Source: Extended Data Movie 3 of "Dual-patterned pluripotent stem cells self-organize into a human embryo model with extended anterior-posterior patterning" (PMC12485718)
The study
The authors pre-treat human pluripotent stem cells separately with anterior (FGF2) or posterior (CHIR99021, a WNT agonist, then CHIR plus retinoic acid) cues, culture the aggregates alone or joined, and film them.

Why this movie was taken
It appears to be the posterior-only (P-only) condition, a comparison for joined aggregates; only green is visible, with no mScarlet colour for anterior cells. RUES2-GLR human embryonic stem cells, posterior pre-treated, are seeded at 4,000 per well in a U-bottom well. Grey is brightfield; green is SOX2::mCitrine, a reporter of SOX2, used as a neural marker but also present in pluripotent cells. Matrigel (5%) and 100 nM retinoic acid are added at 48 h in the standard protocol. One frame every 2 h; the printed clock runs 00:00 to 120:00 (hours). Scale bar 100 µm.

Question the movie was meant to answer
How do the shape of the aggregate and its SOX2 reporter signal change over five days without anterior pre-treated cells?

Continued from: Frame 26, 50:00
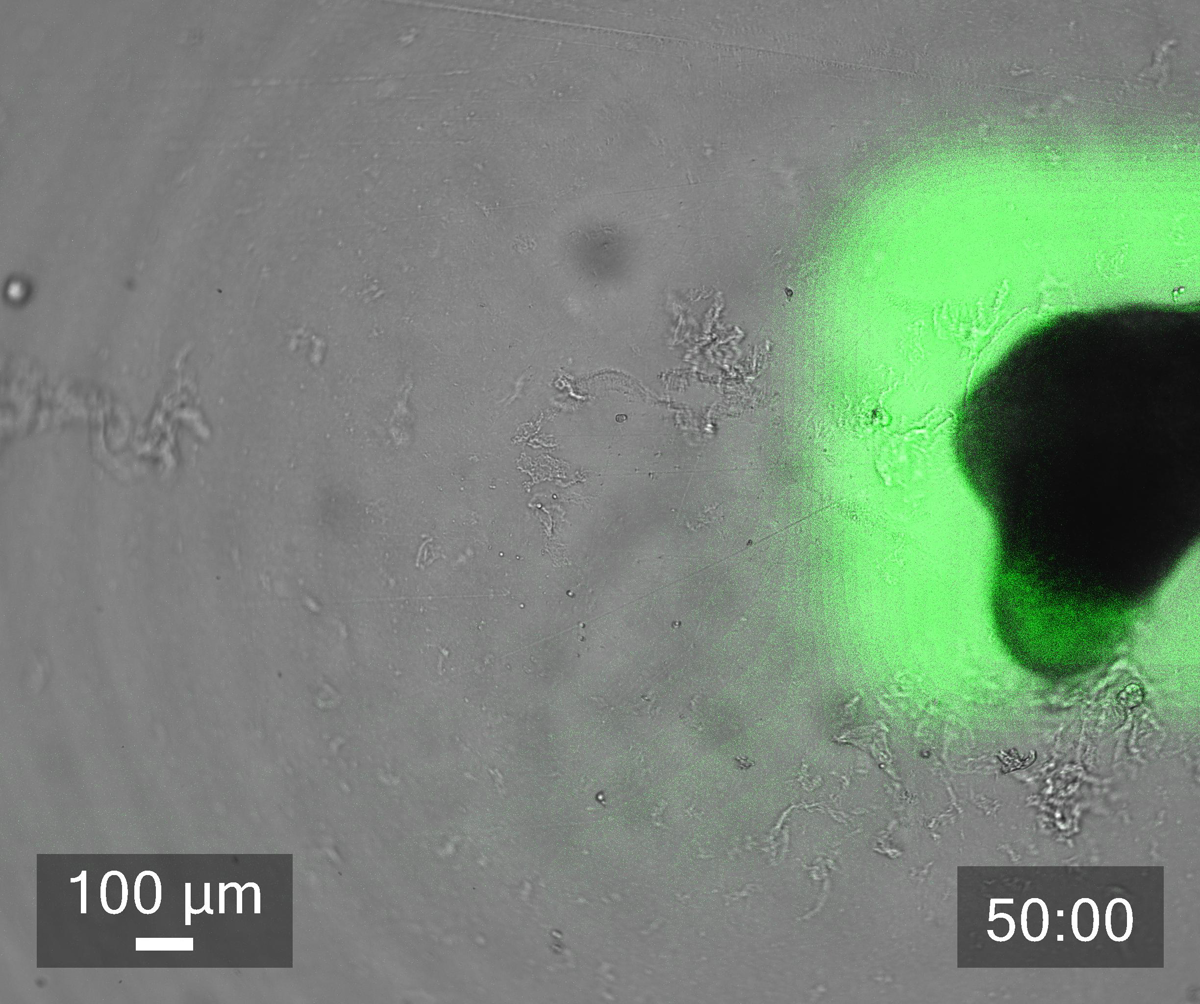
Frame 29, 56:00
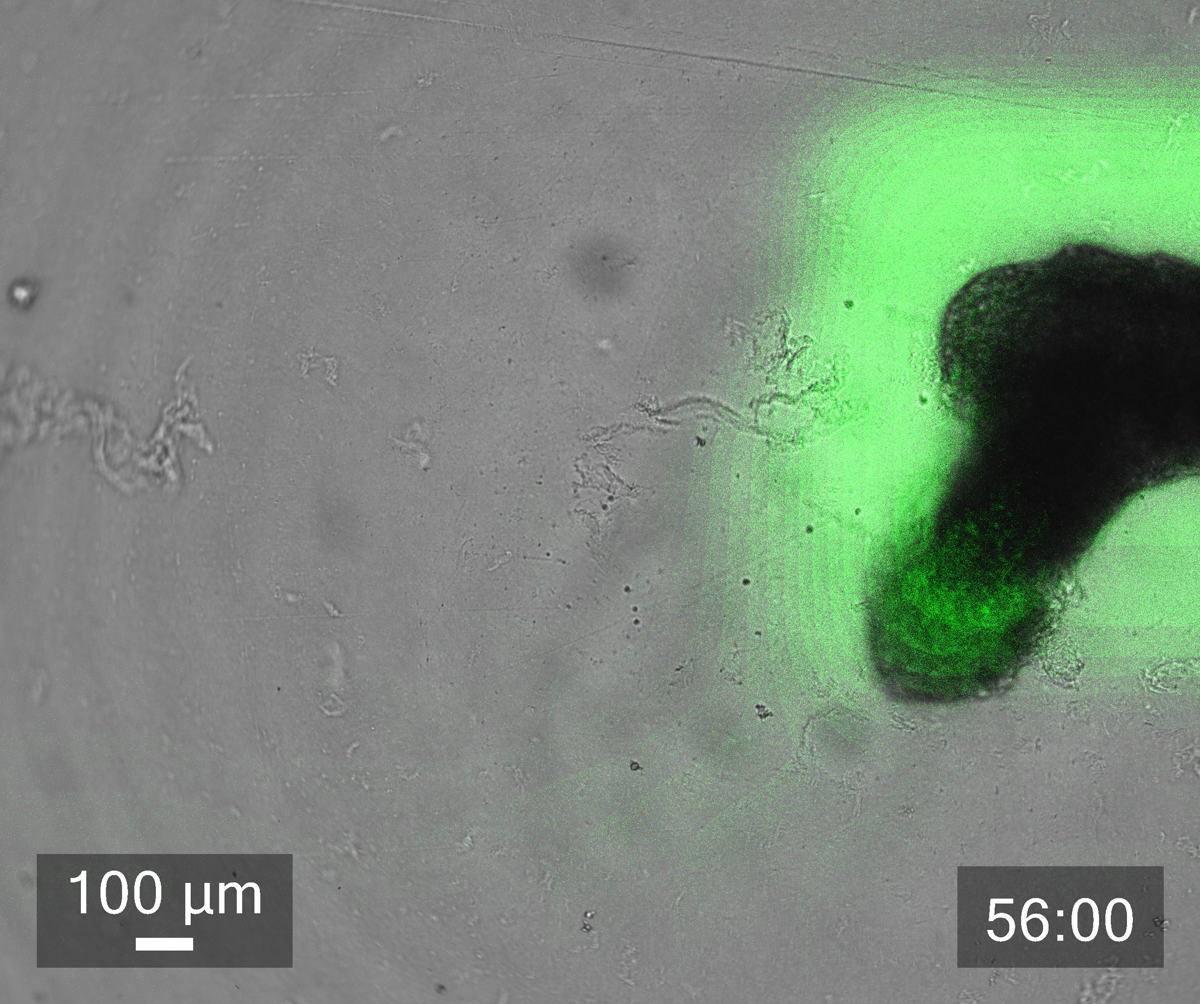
The posterior aggregate is turning its rounded lobe into an elongated limb. From the saddle to the tip, the outgrowth lengthens steadily from roughly 300 to 450 µm with little widening. Directed cell rearrangement, proliferation or both would fit, although rotation could reveal some of the length. A second, smaller lobe also becomes distinct on the adjoining shoulder, so posterior cells alone can form more than one outgrowth. The trend began before the scheduled Matrigel and retinoic acid. Those cues may now support it, but cannot be its only cause.

The main lobe shows cell-scale bright grains by 54:00, strongest at its base. Simple transmission of background would not predict more signal in this thicker region than at the thin tip, so some SOX2::mCitrine-positive cells are probably present, revising my view that the lobe was unreadable. Sharper focus and background fall-off near the tip may exaggerate the pattern, so SOX2 induction is not established, and the dense core remains uninterpretable.

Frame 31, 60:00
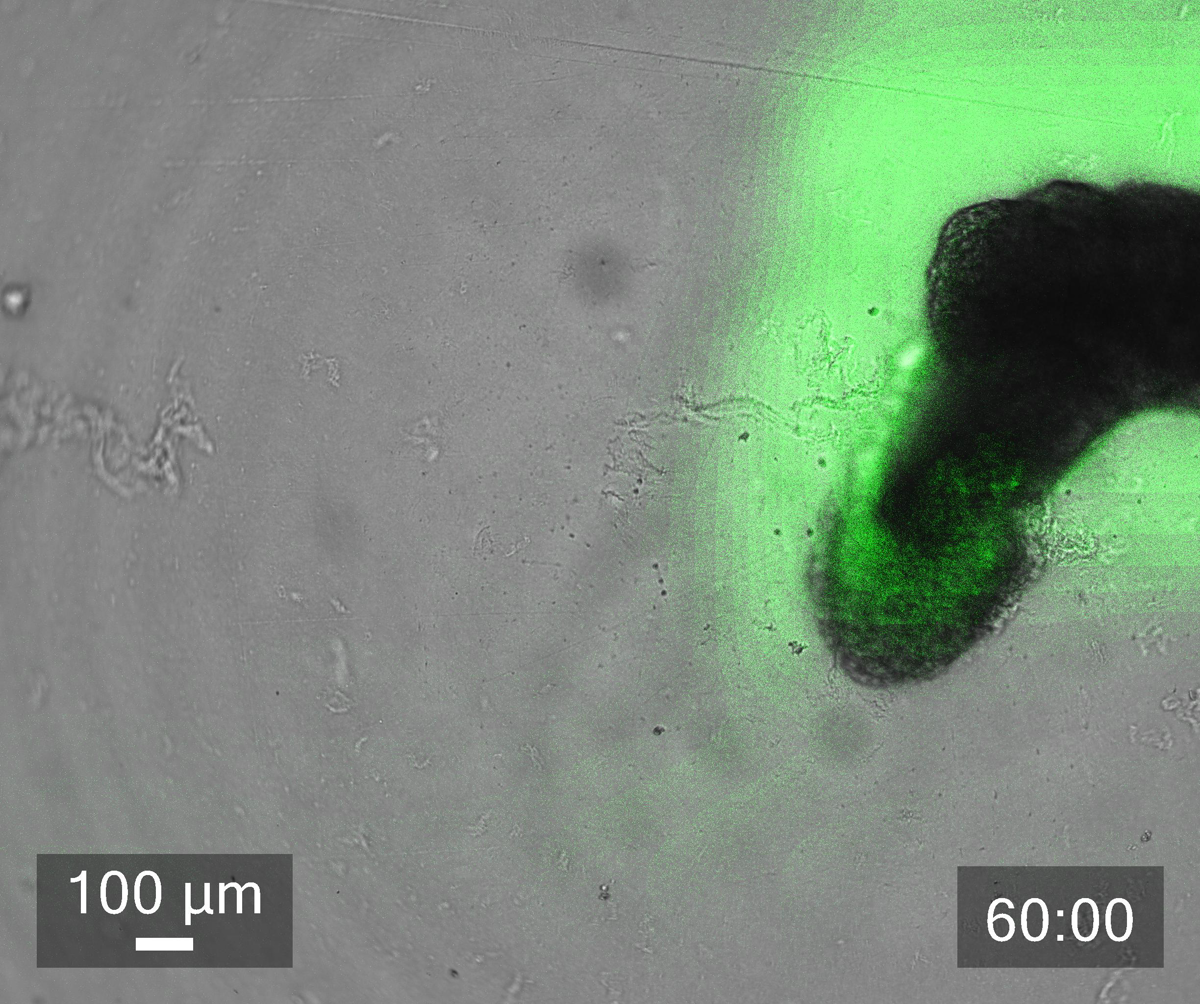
The posterior aggregate's limb is still extending, from roughly 500 to 590 µm saddle to tip, while its end swells by about a fifth in width. It is now resolving into two zones: a dense tongue of core tissue reaches into the translucent tip, which wraps around it like a cap and continues as a thin strip along the concave flank, clear from 58:00. This could be an epithelial sheath over packed tissue, or looser cells sorting to the outside; rotation might also be exposing it.

Grainy SOX2::mCitrine signal persists and now spreads in an arc around the tongue, supporting positive cells there. The strip is too close to the bright background to call SOX2-positive, and the smaller lobe looks less fluorescent, so no domain is settled.

The body shifts about 100 µm, and nearby matrix strands and particles drift roughly 30–70 µm, mostly inward or alongside it, while distant ones barely move. The tissue may be mechanically coupled to a soft Matrigel network, though local fluid flow is possible.

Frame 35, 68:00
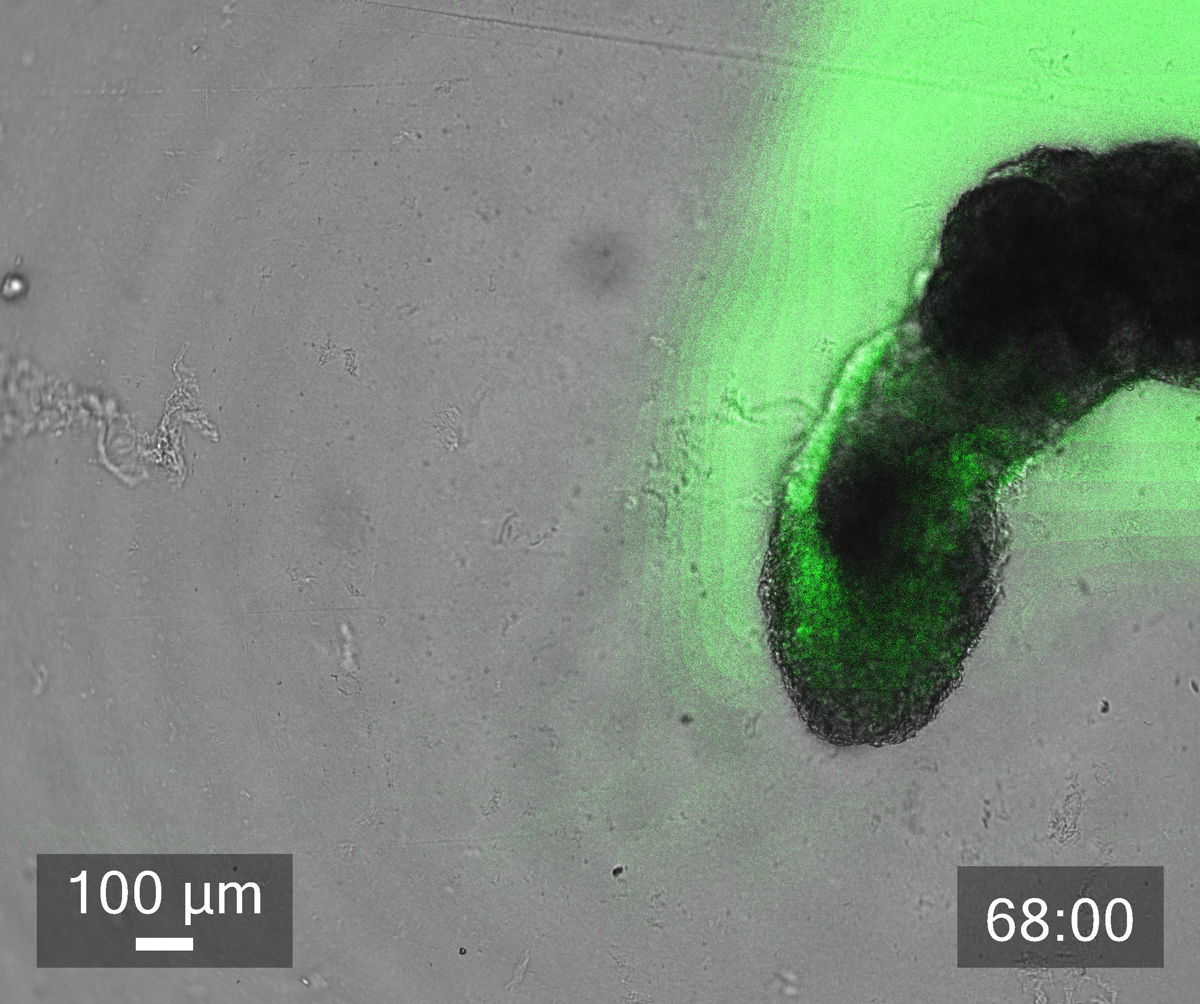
The posterior aggregate is still lengthening its limb, from roughly 590 to 750 µm saddle to tip, while the end widens only slightly. This favours axial tissue growth or rearrangement over simple ballooning. The tip advances slowly at first and then steadily, as the body shifts the opposite way.

Inside, the limb's neck becomes translucent by 64:00, leaving a dense knot near the tip about 150–200 µm across. My earlier "tongue" of core is therefore better read as a local mass linked by a thinning neck. Cell condensation, tissue folding or trapped dying cells could explain the knot, and rotation may contribute.

The flanking strip gains a crisp outer boundary by 68:00, fitting a thin epithelial layer, though a clear cavity passing background remains possible. Patchy SOX2::mCitrine persists on both sides of the knot, including the inner bend, so positive cells probably continue into the limb's base. The weak tip is ambiguous because background also falls there. The main body now looks more lobed, but its bulges are too irregular to call somites.

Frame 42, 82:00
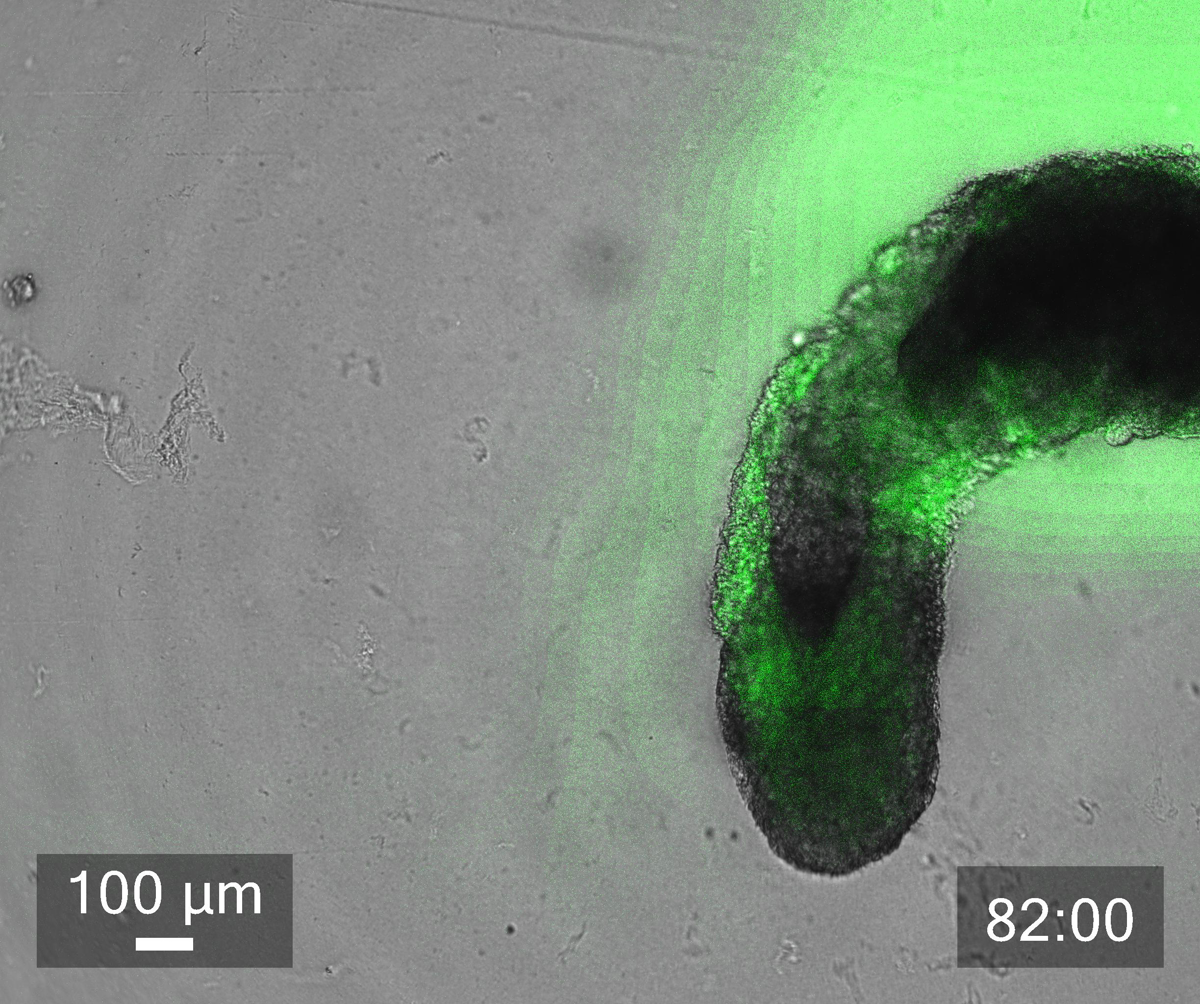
The posterior aggregate's limb is still elongating, and the growth appears spread along its length. The tip advances fairly steadily by about 230 µm while width stays near 400 µm, again favouring axial tissue growth or rearrangement over ballooning. About 100 µm is added beyond the dense knot, which itself moves tipward, so growth at the very tip alone would not explain the shape.

The knot narrows to a wedge as its neck side clears, and a translucent layer widens around the dense core. Cells may be spreading or sorting out of the mass, or a growing epithelium may be wrapping it. The body's separate bulges smooth over, so my "more lobed" reading did not last.

The outer strip becomes grainy at cell scale by 76:00, supporting SOX2::mCitrine-positive cells rather than an empty cavity. Signal also strengthens in the inner bend and neck, but thinning tissue and adjacent background could exaggerate this. The weak tip still cannot be called SOX2-negative.

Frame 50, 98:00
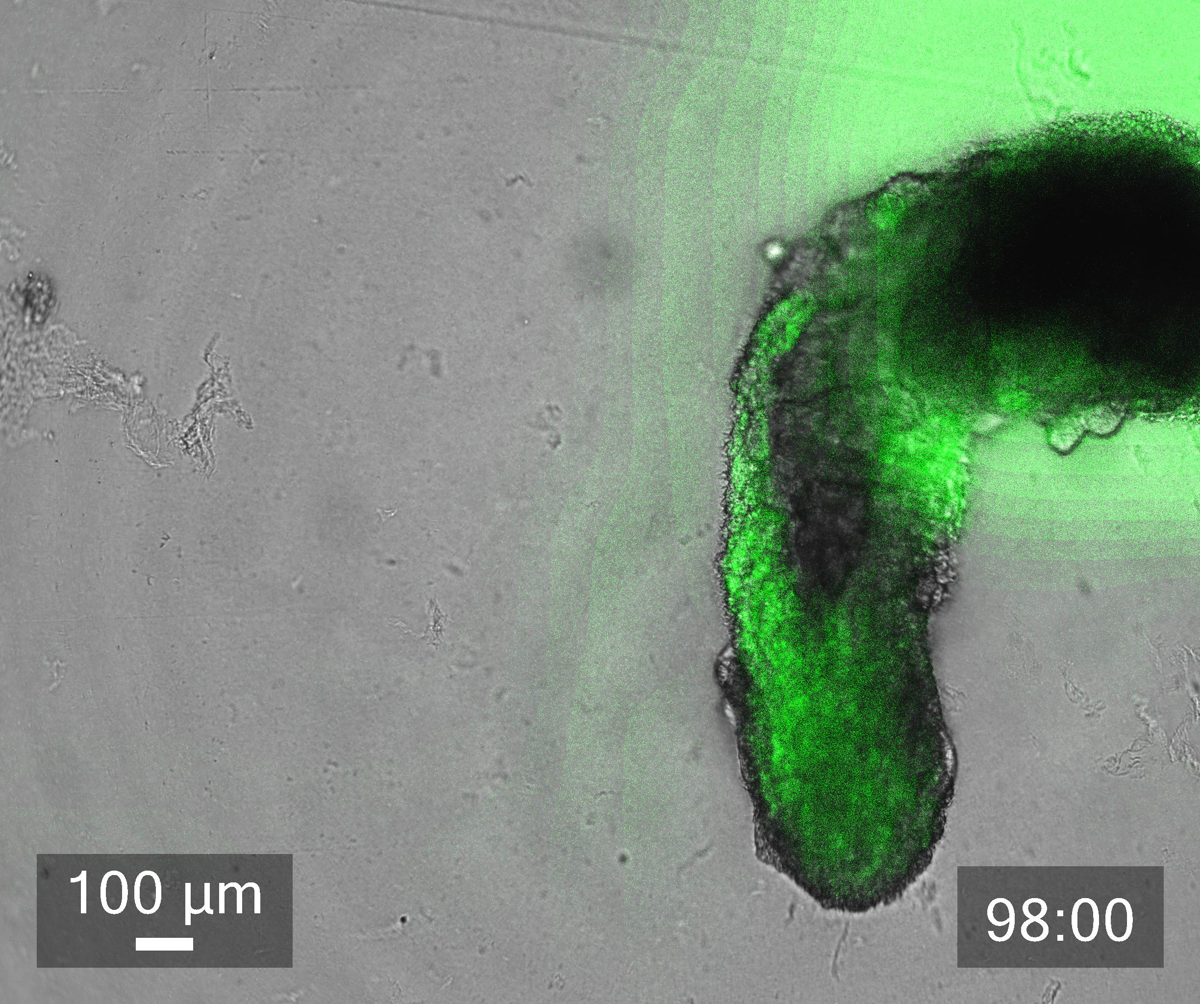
The posterior aggregate's limb now carries clearer SOX2::mCitrine signal far into its distal half. The rise builds gradually from about 88:00, is grainy and is continuous with the outer strip, while the medium beside the tip stays dark. This supports real SOX2-positive cells, so the weak tip I left ambiguous now reads as at least partly positive, with a faint rim. Induction, expansion of positive cells or reporter accumulation could explain it, as could thinning or a focus shift. Posterior cells probably form neural or progenitor tissue alone, though SOX2 cannot separate these.

The knot becomes paler and less sharply wedged, and draws back about 90 µm toward the body, so the SOX2-positive tissue beyond it lengthens. It stays reporter-poor between brighter flanks, suggesting a distinct inner population, possibly mesodermal, or loosening dense tissue.

The limb is still lengthening, though its tip advances only 60–90 µm, because its base moves the other way. It gains about 130 µm from the inner bend to the tip and about 200 µm along the outer flank, with little widening. Unequal growth of the two flanks would fit, but rotation could expose some of the outer length. At 98:00 tip, limb and shoulder slide together by about 40 µm, so the small tip retreat is movement, not shortening. Small translucent blisters form on both distal flanks and enlarge near the inner bend, perhaps local epithelial swelling or dying cells being shed.

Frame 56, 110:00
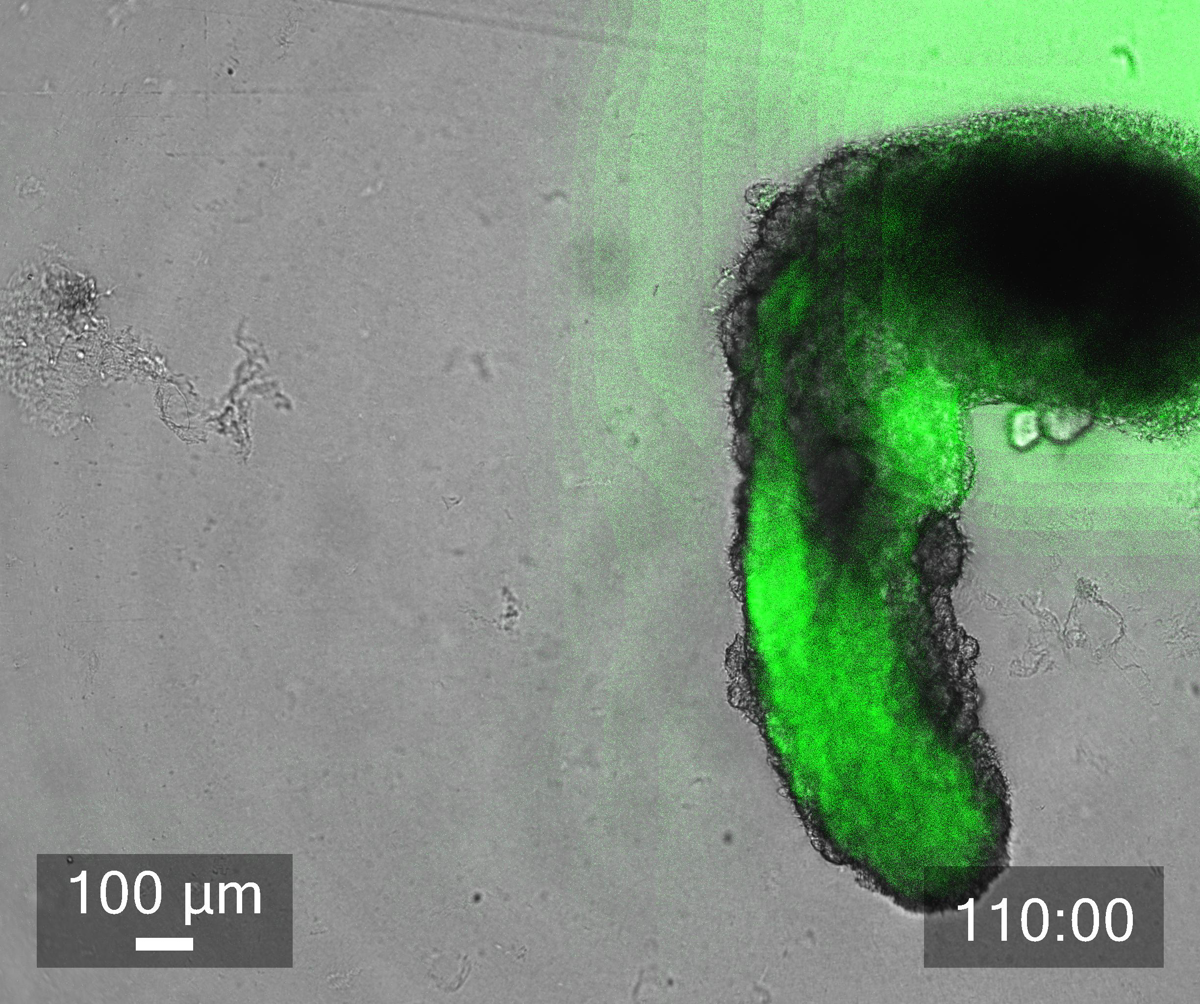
The posterior aggregate's limb is sorting more clearly into a SOX2::mCitrine-rich interior and a reporter-poor coat. The distal signal brightens gradually and becomes nearly continuous to the tip, where the adjoining medium stays dark, so the tip is now convincingly positive. This fits expanding neural or progenitor tissue or reporter accumulation, without anterior cells. Meanwhile, the outer strip near the body loses its bright grains as the coat over it thickens. Covering, lower expression or a focus shift could explain that.

The coat becomes cobbled, and on the limb flank below the inner bend a loose patch compacts into a dense bud roughly 80–100 µm wide. The coat and bud may be surface mesenchyme or epithelium, though their lumps are too irregular to call somites. The blisters on the underside of the body are a different structure: they stay attached and become two smooth, clear vesicles, each roughly 50–90 µm wide. That fits fluid-filled epithelial blebs better than dying cells being shed.

From about 100:00, the limb curves steadily toward its concave side, carrying the tip sideways by about 130 µm with little clear net lengthening. Unequal growth or tension between flanks would fit, although rotation may contribute. The reporter-poor knot keeps shrinking.

